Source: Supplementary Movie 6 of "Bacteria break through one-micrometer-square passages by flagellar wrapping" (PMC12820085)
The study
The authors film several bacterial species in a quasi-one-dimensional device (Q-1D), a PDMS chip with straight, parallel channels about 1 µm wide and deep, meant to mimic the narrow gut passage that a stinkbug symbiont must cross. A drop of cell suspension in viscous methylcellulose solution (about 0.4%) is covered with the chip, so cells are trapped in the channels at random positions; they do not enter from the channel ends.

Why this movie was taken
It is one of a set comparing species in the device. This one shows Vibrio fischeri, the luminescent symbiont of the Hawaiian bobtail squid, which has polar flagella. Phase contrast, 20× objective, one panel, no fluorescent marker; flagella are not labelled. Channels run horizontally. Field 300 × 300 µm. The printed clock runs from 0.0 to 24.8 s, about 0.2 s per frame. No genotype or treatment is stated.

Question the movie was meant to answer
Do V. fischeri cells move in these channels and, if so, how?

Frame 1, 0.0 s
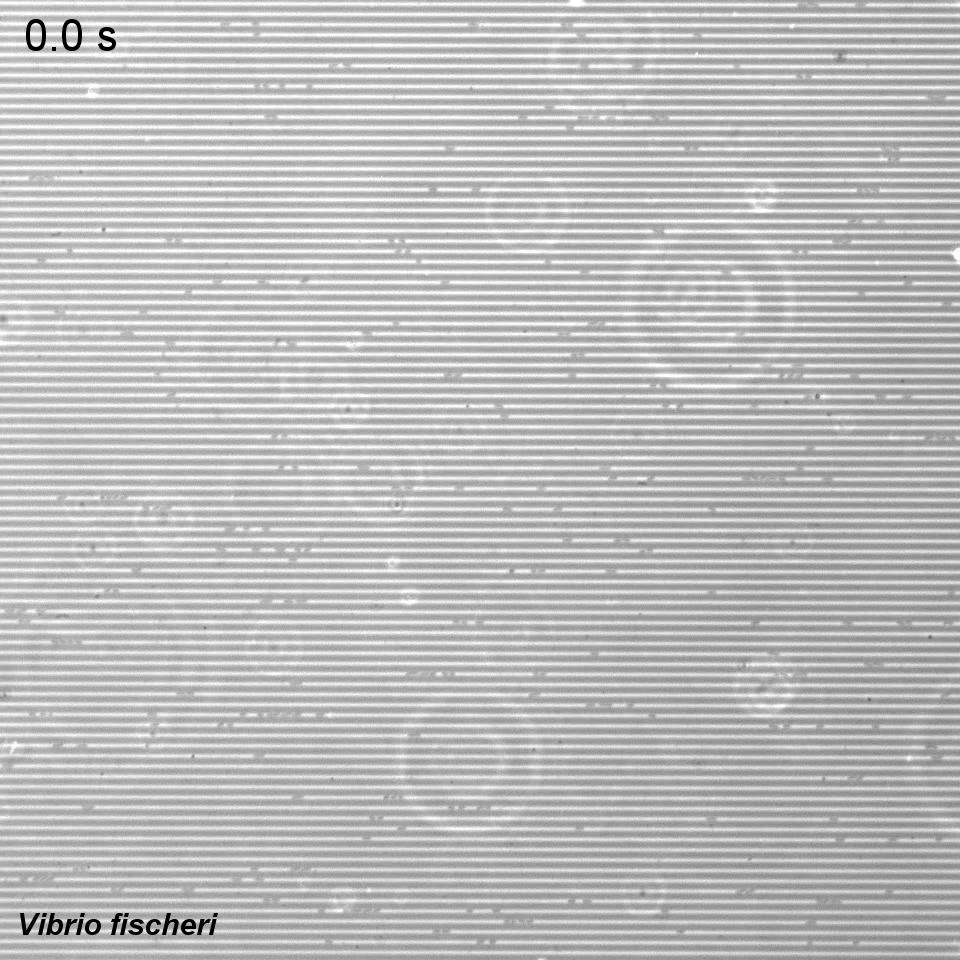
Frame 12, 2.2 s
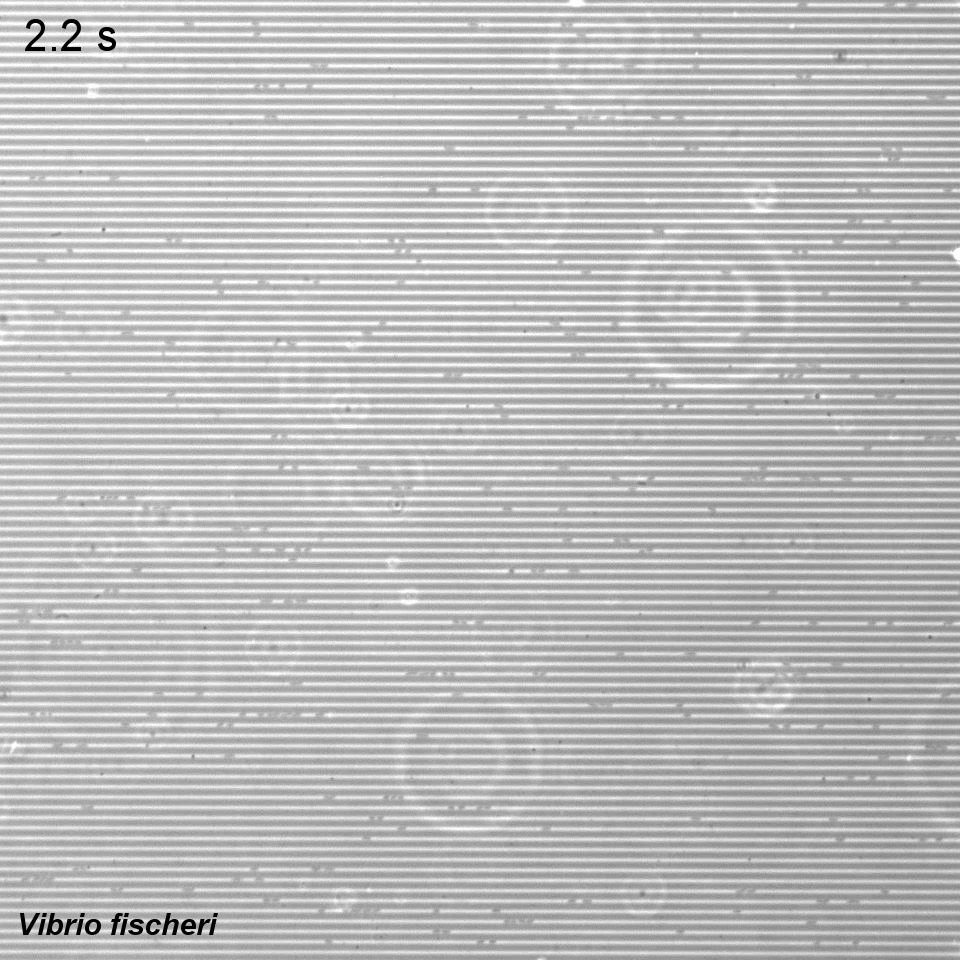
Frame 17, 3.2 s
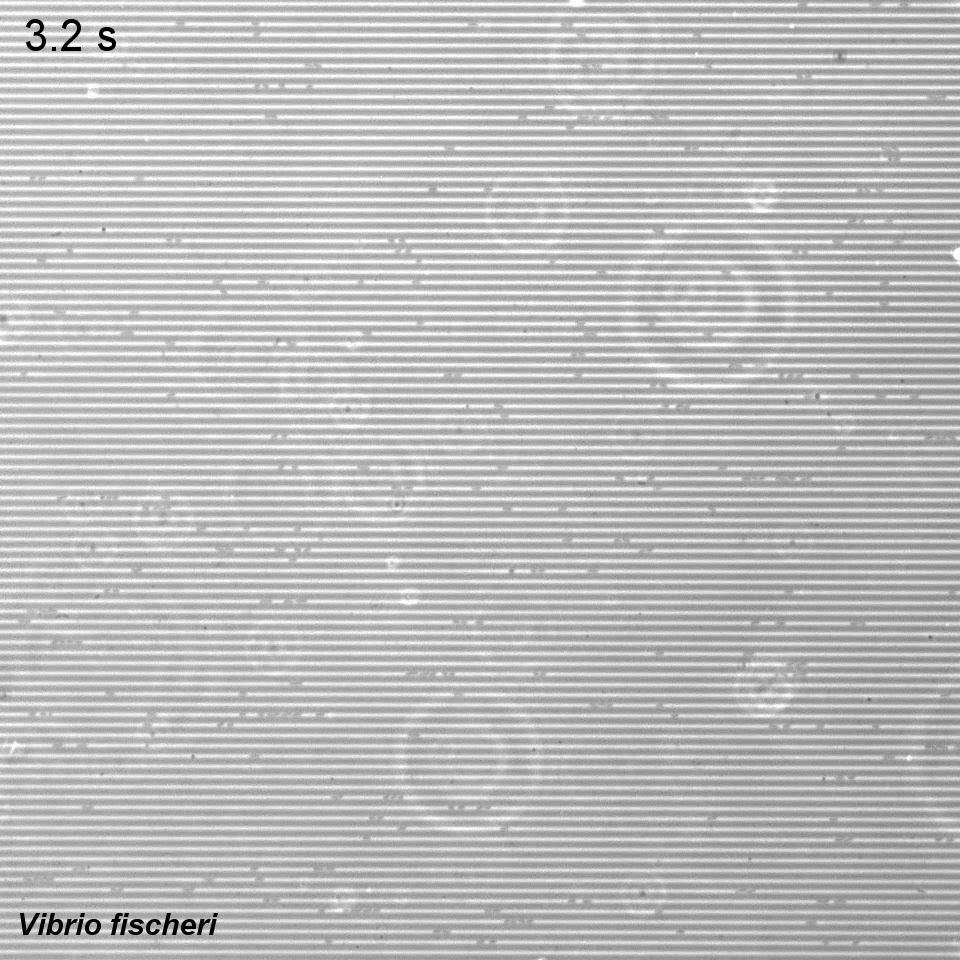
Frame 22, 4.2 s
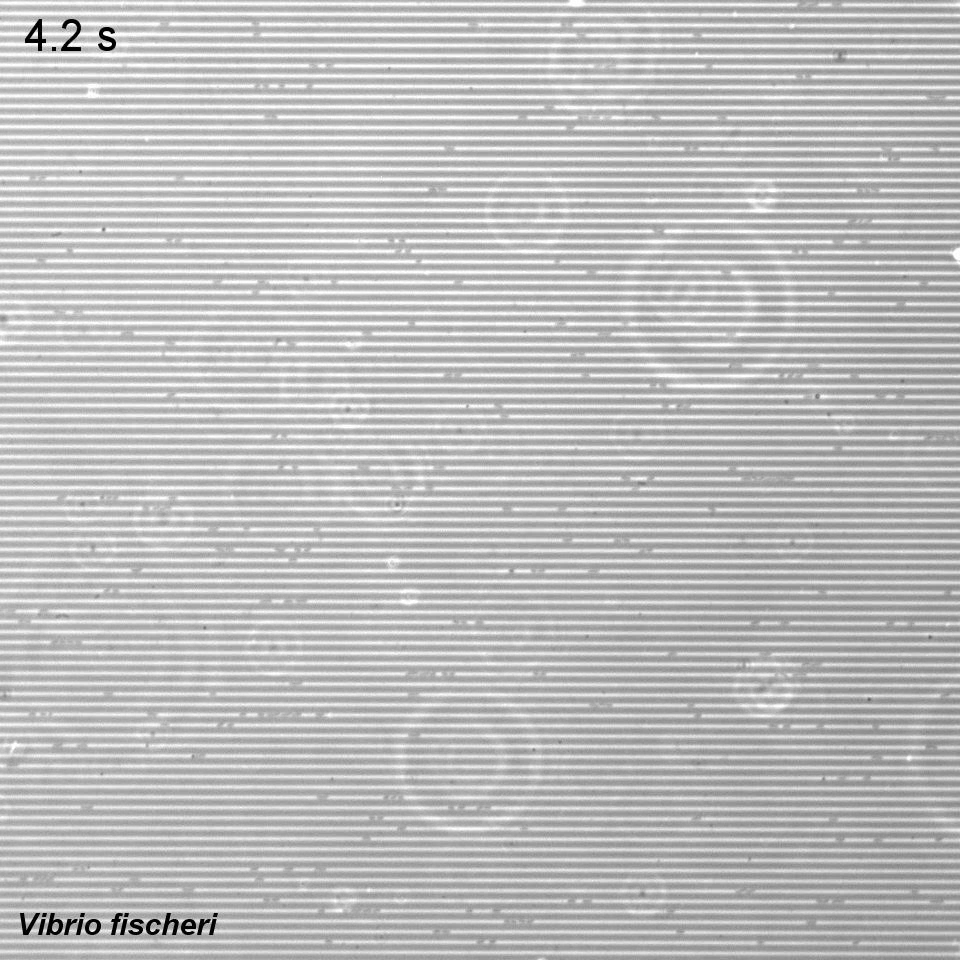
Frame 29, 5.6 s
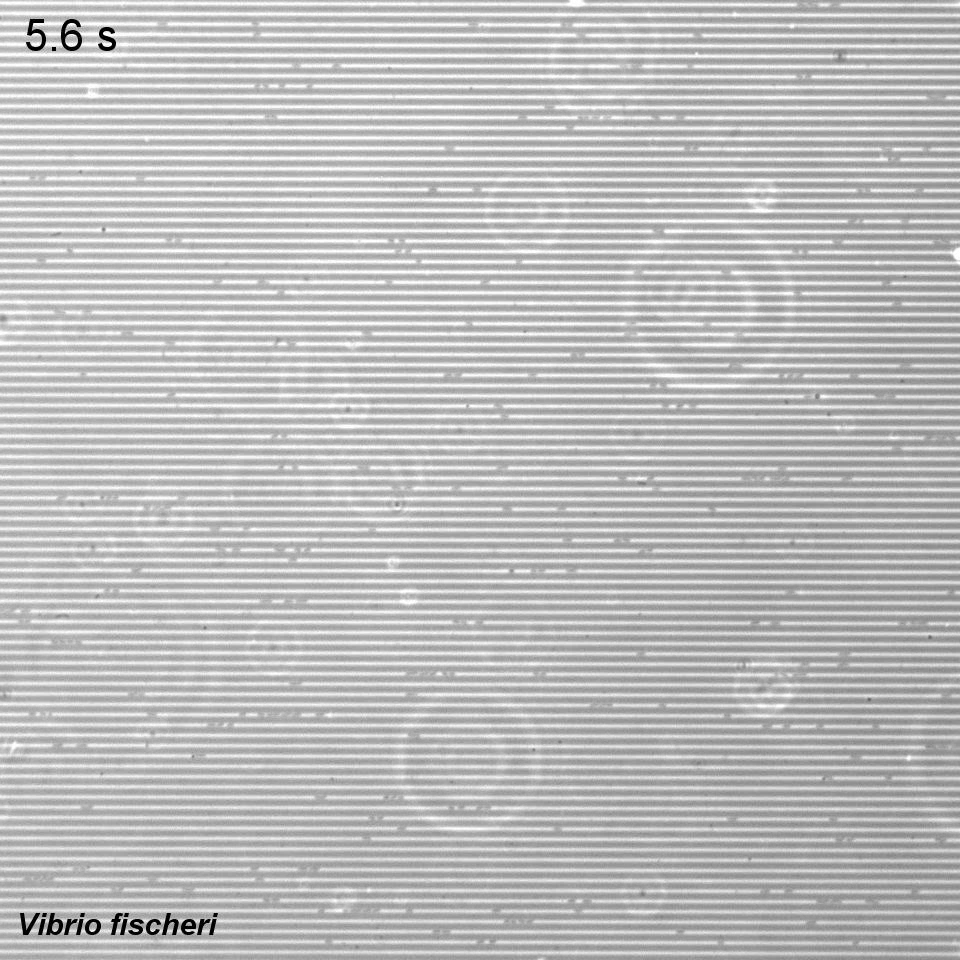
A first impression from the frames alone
A bacterium with one polar flagellar tuft shuttles both ways at similar speed in a channel about as wide as its body. Seen: single cells swim one way, turn within about 0.2–0.4 s and swim back (runs of 11 µm, about 20 µm and 41 µm at near 15 µm/s just above the right-side file), and most swimmers have similar speeds in their two directions. Known: in open liquid, polar-tufted bacteria can push, pull or wrap the tuft around the body, and these modes often differ in speed. Inference: the cell has little room to turn round, so one direction probably uses a second propulsion mode. A wrapped tuft working as a screw against the wall is one candidate, and pulling is another. Near-equal speeds would mean that confinement makes the modes about equally effective, or that the same helix works equally well either way in a tube. The unlabelled flagella leave this open, and it is the most informative unexplained point in the movie.

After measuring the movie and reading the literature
Vibrio fischeri shuttles almost equally fast both ways
In one movie of Vibrio fischeri in channels about one micrometre wide, cells reverse about once a second, and 45 of 59 well-sampled cells have typical speeds in the two directions within 25% of each other, while 9 of 59 appear to have a fixed faster direction.

What cannot be tested comes first: flagella are invisible here, so how V. fischeri pushes itself in either direction is unknown from this movie.

The reader's description of the movement holds up. The field is still and kymographs show dozens of cells zig-zagging. The named cell ran 40, 26 and 10 um at 15-16 um/s. Over about 720 runs the median was 16.3 um/s and 1.0 s, and 306 of 458 scored reversals took no more than one frame.

Typical speeds in the two directions are close in most cells: 45 of 59 within 25%, median ratio 1.14 against 1.09 for shuffled labels. Individual successive runs vary more; 48% of adjacent pairs agree within 20%.

A minority seems to have a fixed fast side: 12 of 59 at p<0.05 against 3 expected, 9 after correction. One drifting cell with no long parking went 6.0 um/s right and 8.9 left. Same-channel neighbours do not share a sign, so flow is unlikely. The claim is not firm. It was strongest after shorter runs were admitted; longer runs gave p 0.03-0.15. Some of these cells bounce on obstacles, and runs within a cell may not be independent.

Other species help little. Salmonella, whose bundle always trails, had none in 21, but that difference from 9 of 59 is not significant alone. C. insecticola had 1 of 19. P. norimbergensis, a wrapping species, had 0 of 54.

The likeliest reading is that the cell stays oriented and reverses its motors. A body flip is improbable in so narrow a channel, but the length test had no positive control. Wrapping in one direction is plausible, because the paper says V. fischeri wraps and shows it direction by direction in C. insecticola. The simple rival is push/pull, with close speeds in V. cholerae and P. putida. The paper's simulation has wrapped and unwrapped speeds far apart in tight gaps and equal near a gap of 0.3; the real gap is unmeasured, so near-equality does not choose between them.

The paper plots V. fischeri displacement, MSD and signed mean but no two-way speeds in anything I opened. What is left as new is a modest measurement from one movie. Labelled flagella filmed through reversals, with speed scored by mode in the same cell, would decide it.

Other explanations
Push/pull without wrapping: fits near-equality, as in V. cholerae (90 and 86 um/s) and P. putida push/pull; less natural for 1.2-1.6 fold cells; about 0.4, not excluded. 
End-for-end flip: channel near body width and one-frame reversals speak against it; not directly tested at sufficient speed; about 0.1. 
Bulk flow or drift: against it are zero field bias, no same-channel agreement, zero drift; below 0.05. 
Obstacle drag: y189 and y839 bounce on a parked object; y292 and y375 have no long parking. Likely part of the asymmetry in some cells; about 0.3. 
Noise in the asymmetric minority: 12 of 59 against 3 expected, but the stricter test is only p 0.03-0.13; about 0.2.

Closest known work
Nearest: PMC12820085 (source, opened at passages, figures as listed): same device and same V. fischeri movie, direction-dependent wrapping in C. insecticola; left as new is only the two-way speed comparison in V. fischeri. 
PMC8478464 (opened at passages): V. cholerae, single flagellum, 90 forward and 86 um/s backward; open liquid. 
PMC5711944 (opened at passage): P. putida tuft, push 25.4 and pull 29.0 um/s, no difference detected, wrapped 15.5; open liquid. 
PMC8092623 (opened at some 'fischeri' passages only): V. fischeri in microfluidic confinement, wall-following; no two-way speed in what I read; the rest unread. 
PMC6814793 (opened at passages): review; push/pull unconfirmed for tufted Vibrio, wrapping noted. 
PMC7214458 (abstract only): E. coli in narrow channels. 
Kinosita 2018 (V. fischeri wrapping) was not returned by the search and not opened; it may already hold V. fischeri speeds by direction.

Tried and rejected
Alternation of run speed: lag-1 -0.04 (n 369), lag-2 0.00 (n 206), none. Injected ratio: 1.3 clearly raised the spread, 1.15 did not exceed what was observed; 90% power at 1.2 was found in the strictest 13-cell subset, for a ratio shared by all cells with random sign, not for single cells. Obstacle-filtered and longer-run subsets: implied ratio 1.09-1.13, p 0.026-0.147. Body-length flip test: negative, no positive control. A check's script failed, corrected in a check. Crossing kymographs (y66, y323): one y66 event looks like approach and bounce, but identity swaps cannot be excluded; steps within 15 px of another tracked cell were dropped. Speed per flagellar mode from labelled C. insecticola (S12) was unusable.

